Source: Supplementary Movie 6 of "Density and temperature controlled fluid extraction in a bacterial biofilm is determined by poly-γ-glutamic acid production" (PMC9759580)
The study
The authors dry a 3 µl drop of B. subtilis suspension on biofilm-promoting MSgg agar and film the first hours of growth, comparing wild type with mutants and different temperatures.

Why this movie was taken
It is an annotated, edited time-lapse of the basic description of the early colony. From the text it should be wild-type NCIB 3610 at 38 °C; the file itself does not print strain or temperature. Brightfield, one panel, imaged from below through the agar (about 4 mm thick), so the underside of the colony is seen. There is no fluorescent marker; coloured arrows, text and any coloured shading were added by the authors. Labels mark the bare agar, the coffee ring (dense band of cells left at the drop's edge as it dried) and the lower density region inside it. The clock runs from 40 to 430 min; many frames are repeated. Scale bar 500 µm.

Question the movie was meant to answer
How do the interior and the edge of the colony change in the first hours after deposition, and where and in which direction do any changes spread?

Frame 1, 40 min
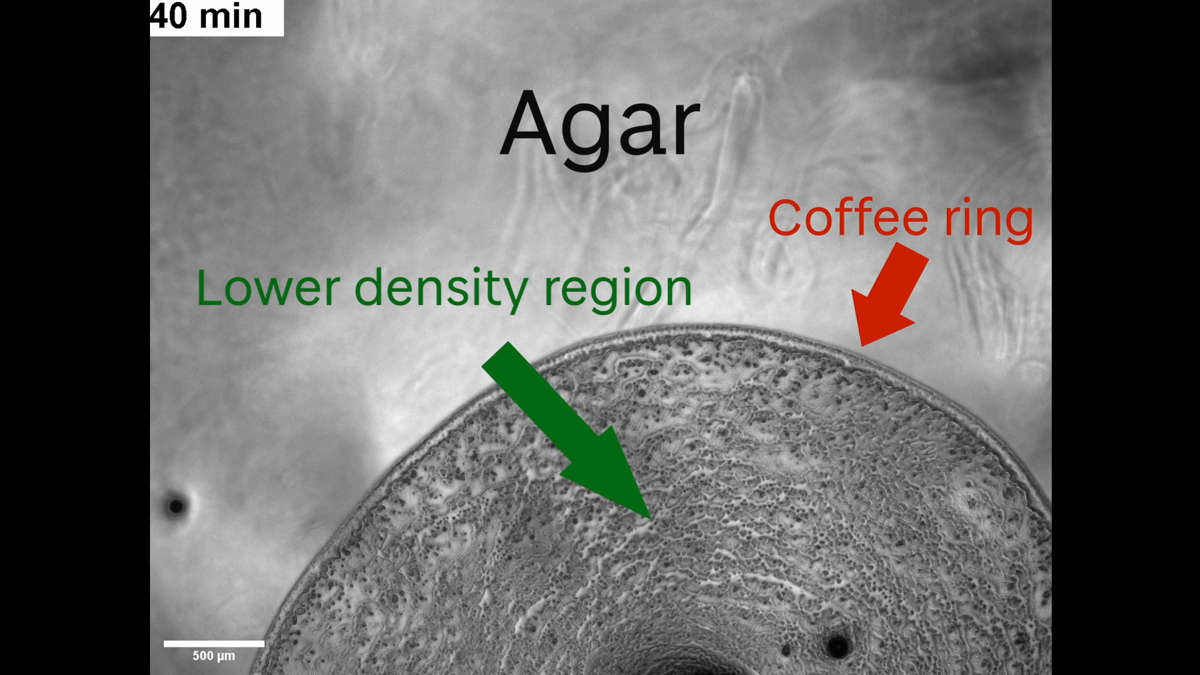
A young *Bacillus subtilis* colony, probably wild-type NCIB 3610, has been deposited on agar but has not yet built a visible biofilm. Drying has set its starting layout: outward flow in the evaporating drop carried cells to the pinned edge, where they form the narrow, continuous coffee ring. The remaining cells settled inside as a sparser, uneven layer, with small clumps and curved rows separated by paler gaps, and a denser patch toward the colony centre. Brightfield contrast reports cell packing and thickness here, not gene expression, and single cells are not resolved.

From other work, MSgg supplies glycerol and glutamate and favours matrix production. Flagellated single cells give way to non-motile chains that secrete exopolysaccharide, TasA fibres and the BslA surface coat, while surfactin lowers surface tension and can help colonies spread. Which of these states the cells occupy now cannot be read from this frame.

The colony therefore starts with two neighbouring populations at different densities, which probably differ in crowding, nutrient supply and signal build-up. The movie asks whether they develop differently, and where changes start and travel. At 40 min the edge is smooth and no cells are visible beyond the ring, so this is the baseline for judging expansion.

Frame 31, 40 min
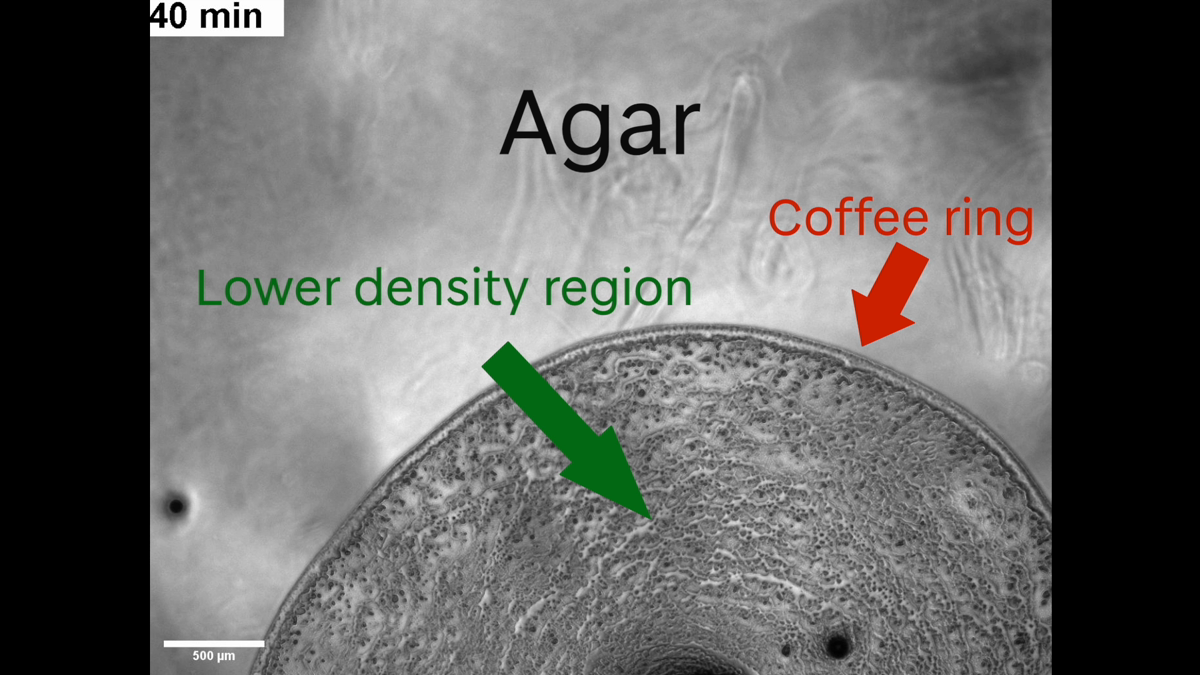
The colony shows no change because no biological time has passed: the clock still reads 40 min, and the coffee ring, the clumps and gaps of the interior, and the bare agar are the same as before. The authors are holding one time point while the labels are read, so this stillness is not evidence that the cells are in lag, non-motile or not dividing. The starting state therefore stands as described, with a dense rim of cells enclosing a sparser, patchy interior and no visible outgrowth past the rim. Growth, movement and any spreading change can only be judged once the clock advances.

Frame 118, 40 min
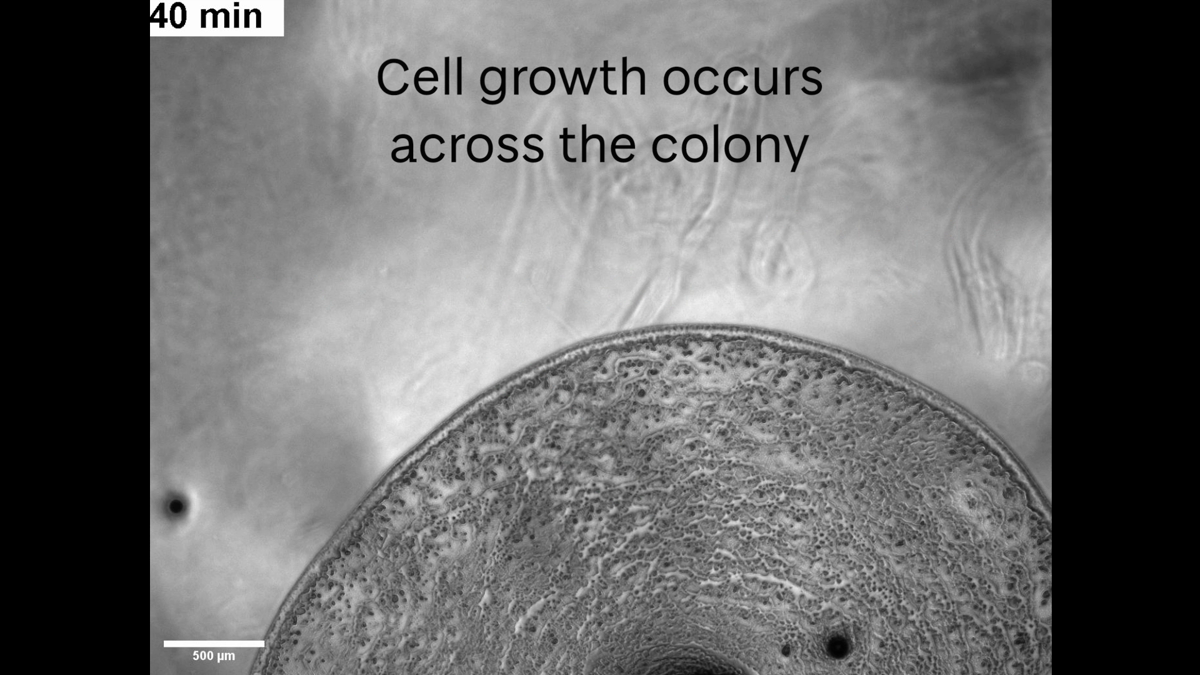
The colony has still not changed, because the clock remains at 40 min: the coffee ring, the clumps and gaps inside it, and the clear agar beyond are the same as before. The authors' new caption, that cell growth occurs across the colony, announces what comes next and is not yet something these frames show.

It does set a testable expectation. If cells in both the ring and the sparser interior elongate and divide, the pale gaps between clumps should fill and darken throughout the colony, rather than only at the rim where fresh nutrient lies just outside. Growth everywhere is plausible this early, since each cell layer probably still sits on agar with plenty of glycerol and glutamate beneath it, and the colony is too thin to starve its centre. Filling confined to the edge would argue against that.

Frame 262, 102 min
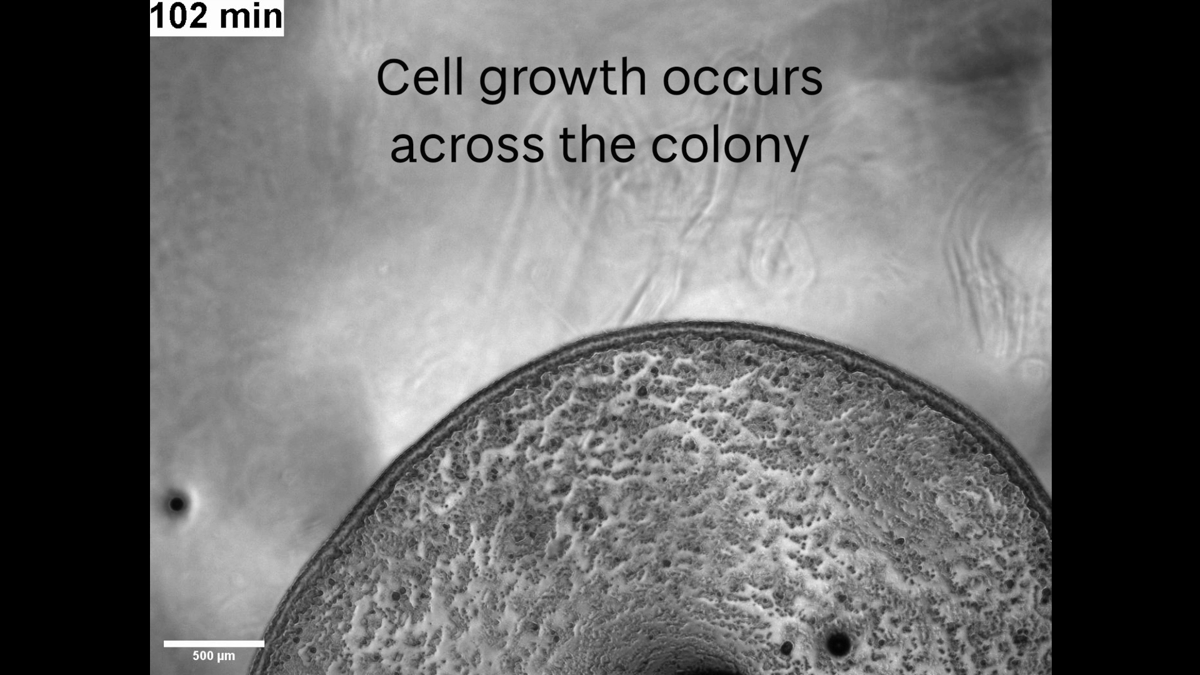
The colony is now changing in both populations, which fits growth across its whole width. In the interior, the fine mesh of clumps and curved rows is little changed until about 60 min, then coarsens. Pale streaks between clumps widen and join, first nearer the centre and later close to the rim, and by 92-102 min grainy patches blur the original pattern. Meanwhile the coffee ring thickens and darkens, its inner margin becomes scalloped, and its outer edge advances by only about 10 µm (roughly 0.2 µm/min).

Elongating and dividing cells are probably packing and piling up where they landed, with the ring gaining bulk more than area. My expectation that interior gaps would simply darken was too simple: the zone next to the ring does darken steadily, but the deeper interior brightens, because brightfield also reports surface relief. Water drawn into the layer by matrix or surfactin could contribute to that relief, and motile cells could be rearranging, but neither can be resolved here. The centre-to-rim order of the coarsening is gradual, without a sharp travelling front.

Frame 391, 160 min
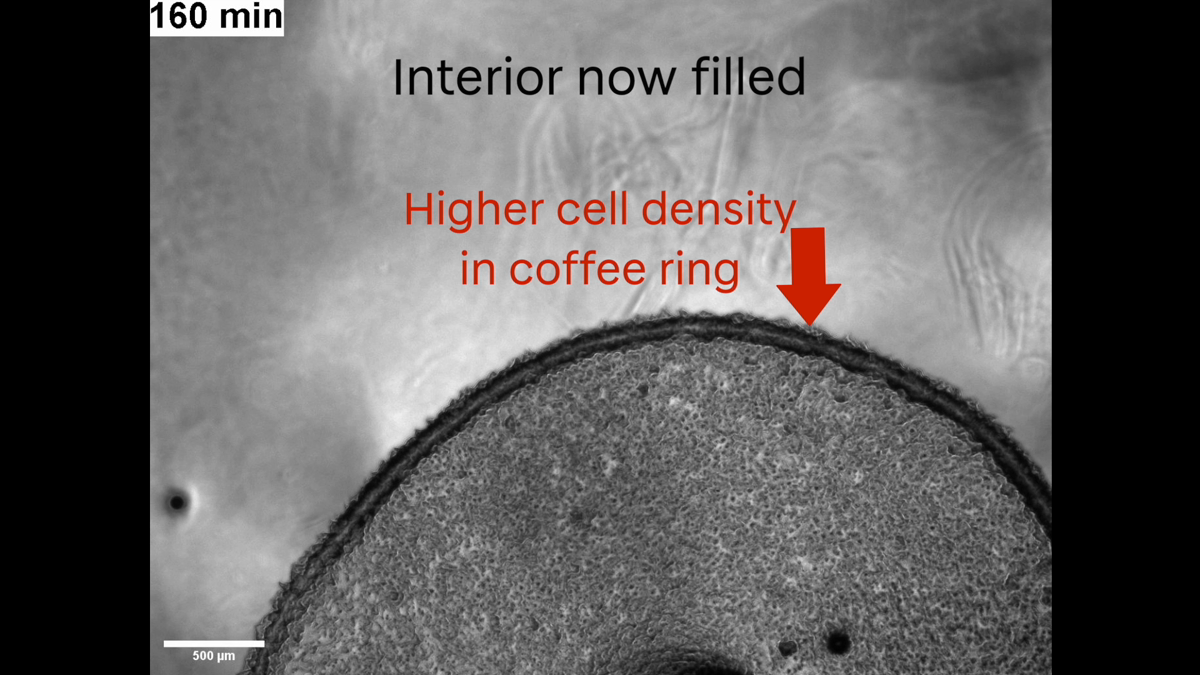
The interior population closes its gaps and becomes a nearly continuous layer, most likely because cells keep elongating and dividing until neighbouring clumps meet. The pale areas begin to shrink piecemeal soon after 100 min, somewhat earlier at mid-depth than toward the rim, and by 150-160 min a fine, fairly even mesh covers the interior. The pale areas were therefore probably thinly populated gaps, at least in part, so the expected filling did occur. The loss is patchy, with no sharp travelling front, as expected if local starting density sets when each area fills.

The coffee ring keeps its head start, thickening and darkening as the interior evens out. From about 132 min its smooth outer margin breaks into small bumps, and the edge speeds up from about 0.4 to 0.7 µm/min, gaining about 30 µm in this interval and standing some 40 µm beyond its starting line by 160 min. Growing cells or chains are probably being pushed or buckled outward by crowding. Surfactin-aided spreading could contribute, but the slow, short-range advance gives no sign of rapid swarming.

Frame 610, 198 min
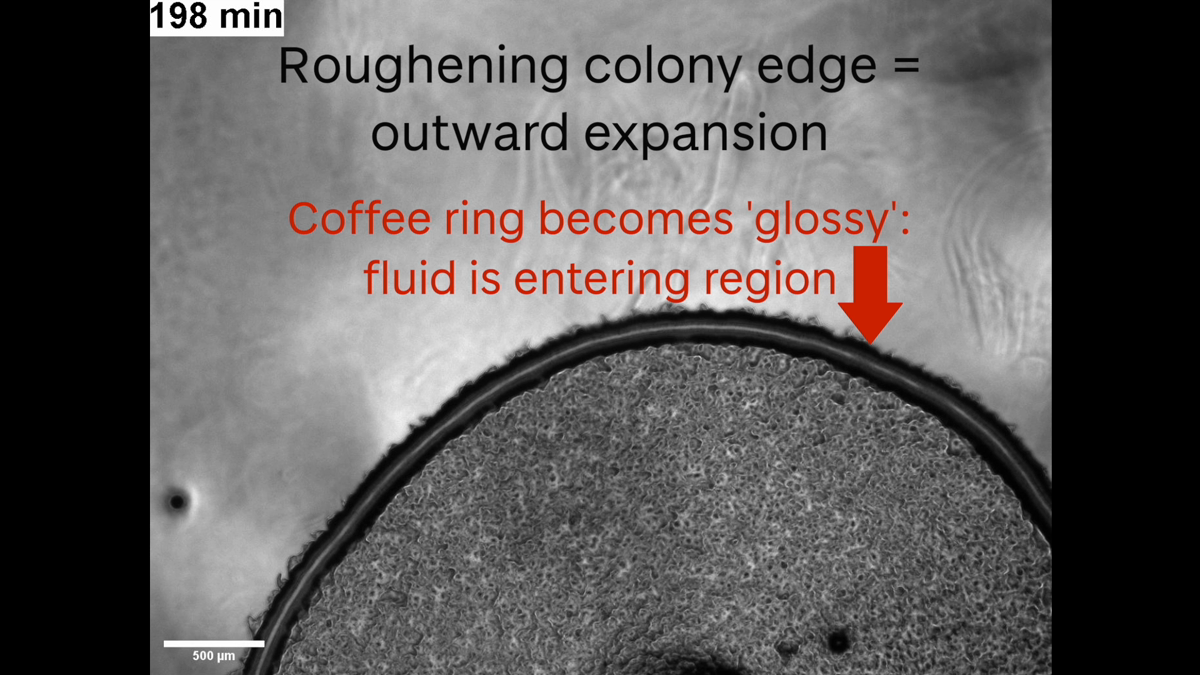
The coffee ring changes physical state while the interior does not: fluid is probably collecting around its crowded cells. At 174 min the ring is still grainy, but by 192 min it is a smooth, dark band with a thin bright line along its crest, all around the visible arc. A wet, rounded ridge acting as a cylindrical lens would give that line. Cell growth alone could thicken and round the ring, but it would less easily erase its texture within about 18 min.

Dense cells probably draw water from the agar with secreted osmolytes or matrix polymers. Surfactin, which is quorum-regulated in other work, could help wet the surface. Either would favour the ring first, and the fluid could let flagellated cells swim, though no swimming is resolved here. The interior stays a matte mesh, so no wet front has visibly moved inward.

The colony also keeps expanding. Small tufts outside the ring, probably growing chains, become more distinct and the margin reaches its roughest so far, while the edge gains about 20 µm (0.6 µm/min until about 190 min, then slower), several times its pace in the first hour. That is consistent with expansion by growth and pushing, which begins to flag as the ring turns wet.

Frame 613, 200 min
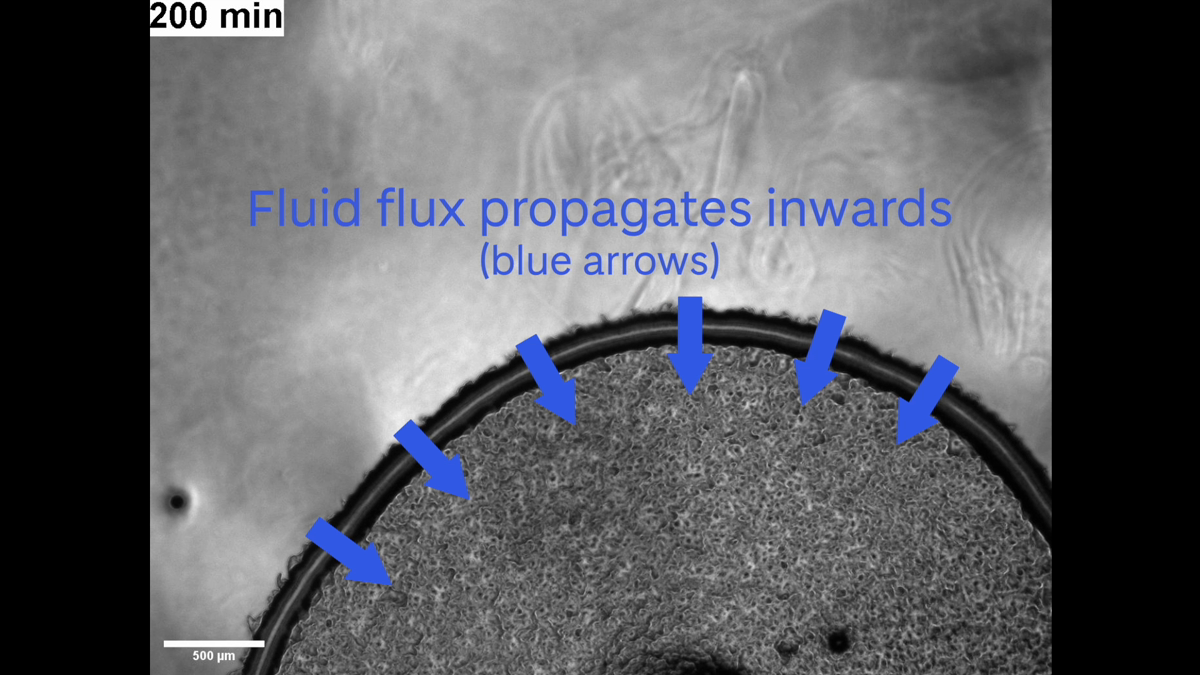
The colony has hardly changed in these two minutes: the coffee ring remains a smooth, wet-looking band with its bright crest, and the interior cells still form a matte mesh right up to the ring's scalloped inner margin. The authors' caption and arrows announce an inward fluid flux, but no wet front has yet crossed that margin.

The claim makes a useful prediction. If fluid gathered by the crowded ring cells spills or is wicked inward, or if a diffusing signal such as surfactin triggers neighbouring cells, the interior next to the ring should lose its texture first, with a continuous boundary then moving toward the centre. If instead each patch draws up water once its own cells are dense enough, wetting should begin in scattered places, perhaps early in the denser central patch. A front alone would not separate flow from a relayed signal; its speed and shape might help.

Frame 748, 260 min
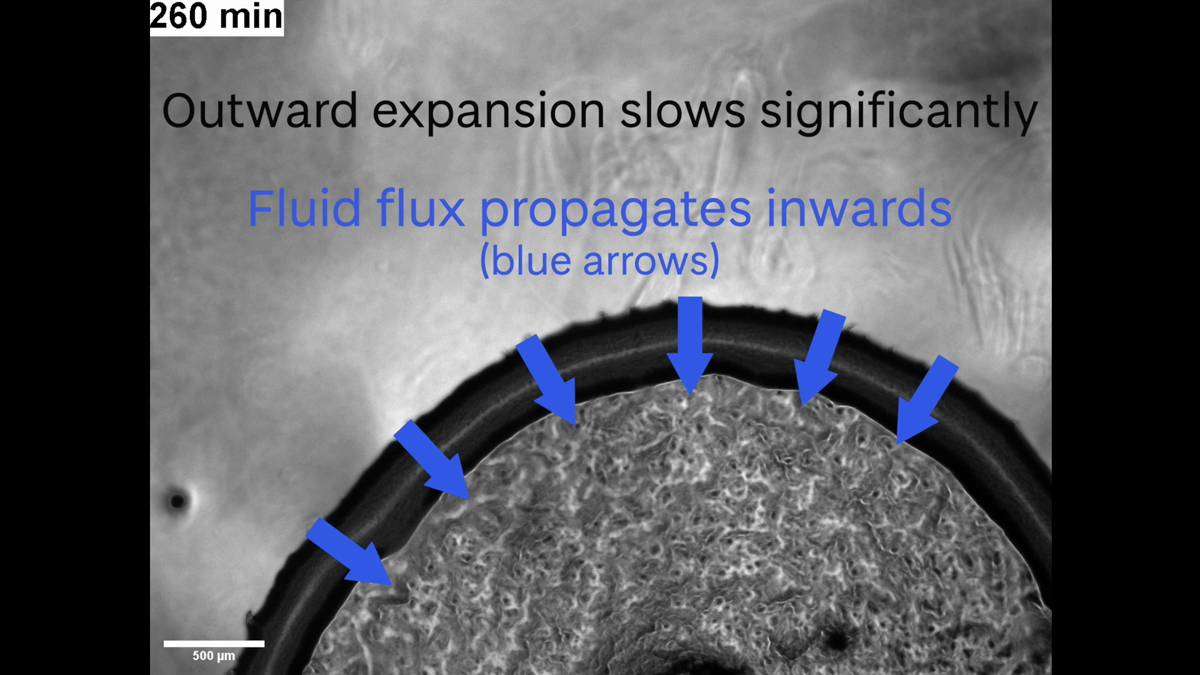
The colony is now turning its interior into wet ridge from the rim inward, as expected if fluid or a signal spreads from the coffee ring. Between 200 and 260 min the smooth, dark band widens continuously, its inner margin advancing roughly 150 µm (about 2-3 µm/min) and changing from scalloped to a sharp, gently wavy line. The bright crest shifts inward too, which supports a single liquid ridge acting as a lens.

The outer edge gains only a few tens of micrometres, and its fine tufts merge into broader bumps, so the fluid probably meets a pinned edge on bare agar but a wettable cell layer inside. Osmotic water uptake by ring cells could feed this spread. Growth may add bulk, and a relayed surfactin signal remains possible.

Ahead of the front, the interior mesh coarsens, earliest in patches near the rim, probably through growth and buckling or early wetting. No separate wet pools appear, which weakens independent local wetting.

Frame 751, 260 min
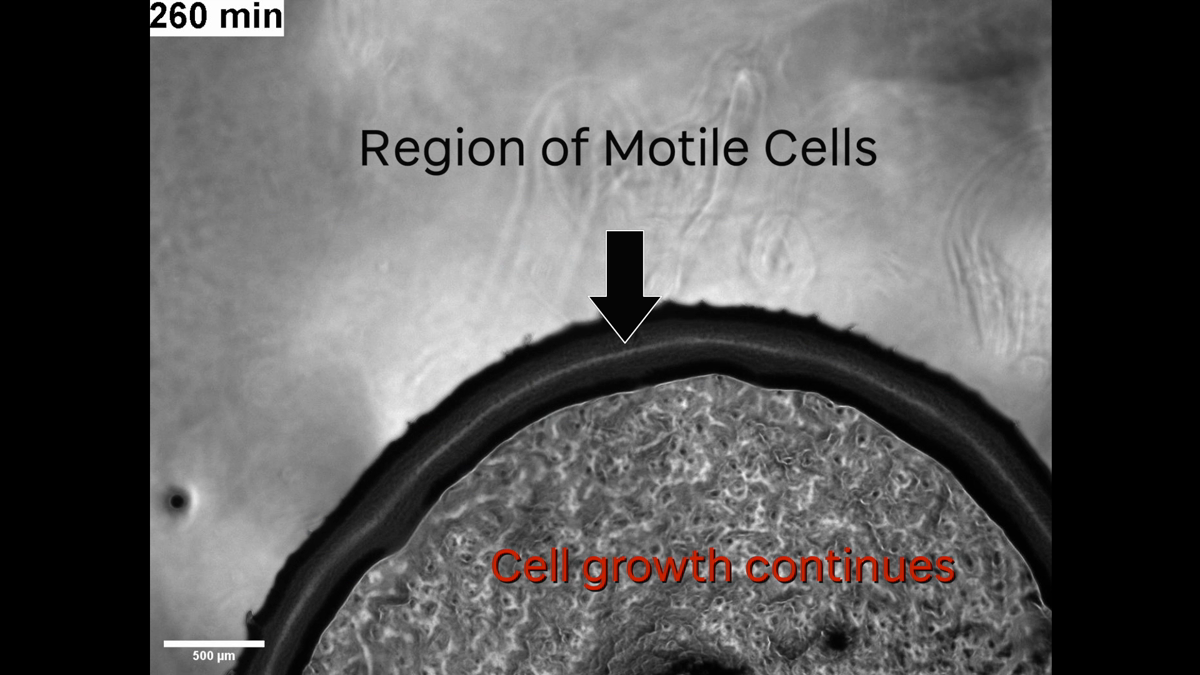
The colony has not changed, because the clock is held at 260 min: the wet ridge, its crest and the sharp boundary with the textured interior are all where they were. The authors' new labels assign the two zones different states, with motile cells in the ridge and continuing growth inside, but a held frame cannot show swimming and single cells are not resolved.

The assignment is plausible. Flagella need a liquid film deep enough to rotate in, so fluid gathering in the ring could free cells that capillary forces had pinned, and swimming would keep mixing them, which fits the ridge's smooth look. Interior cells, still in a thin film, would stay where they divide and keep their clumped pattern. On this reading, the front marks where movement becomes physically possible, not necessarily a switch in flagellar gene expression. If so, interior clumps should lose their pattern as the front reaches them.

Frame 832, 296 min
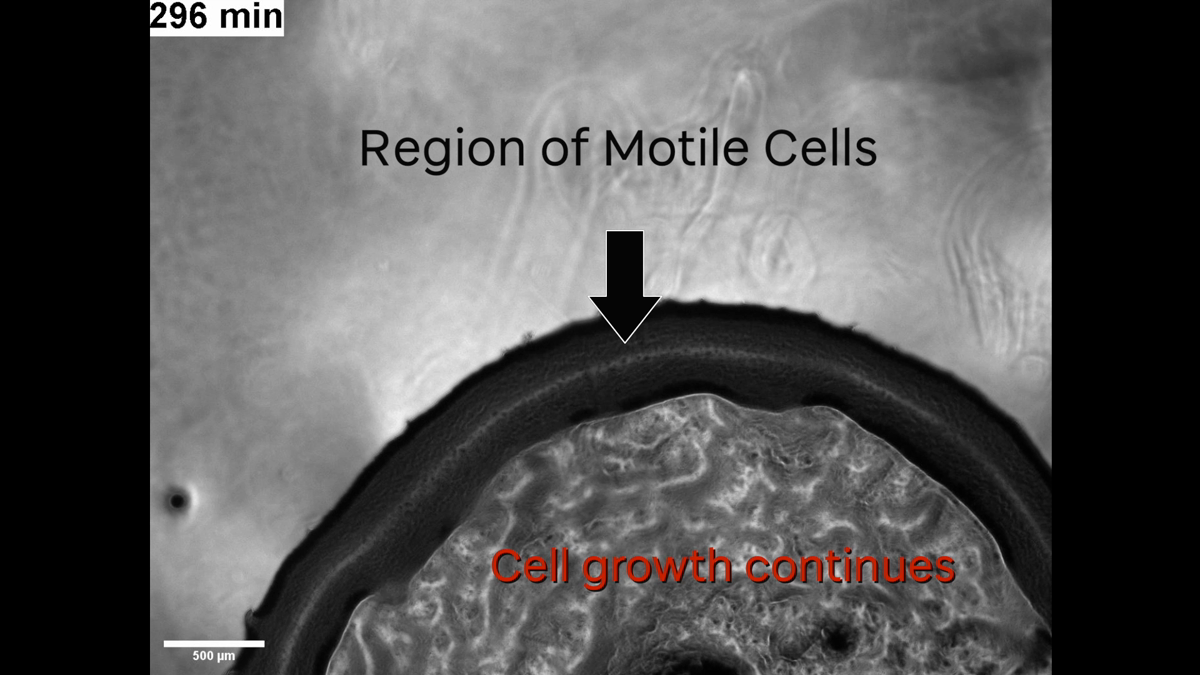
The wet ridge keeps taking over the interior, and the cell layer ahead of it is now changing too. The inner margin moves in by about 100 µm in 36 min, near its earlier pace, while the outer edge barely advances, so fluid still spreads mainly over the wettable cell layer. The crest shifts inward and turns faint and grainy, as expected if the ridge broadens and flattens, perhaps with cells moving in it.

Ahead of the margin, the fine mesh merges into smooth patches bounded by pale bands, first near the rim and then deeper, while the denser centre stays finely textured. Along one flank the sharp boundary becomes indistinct by 290-296 min as the ridge meets such patches. The interior cells are probably being wetted by a thin film running ahead of the ridge, or by local water uptake triggered by a spreading signal; growth alone would less easily smooth them in this order. My earlier dismissal of wetting outside the ridge was therefore too strong. Clump patterns disappear at the front, as predicted, but swimming remains unresolved.

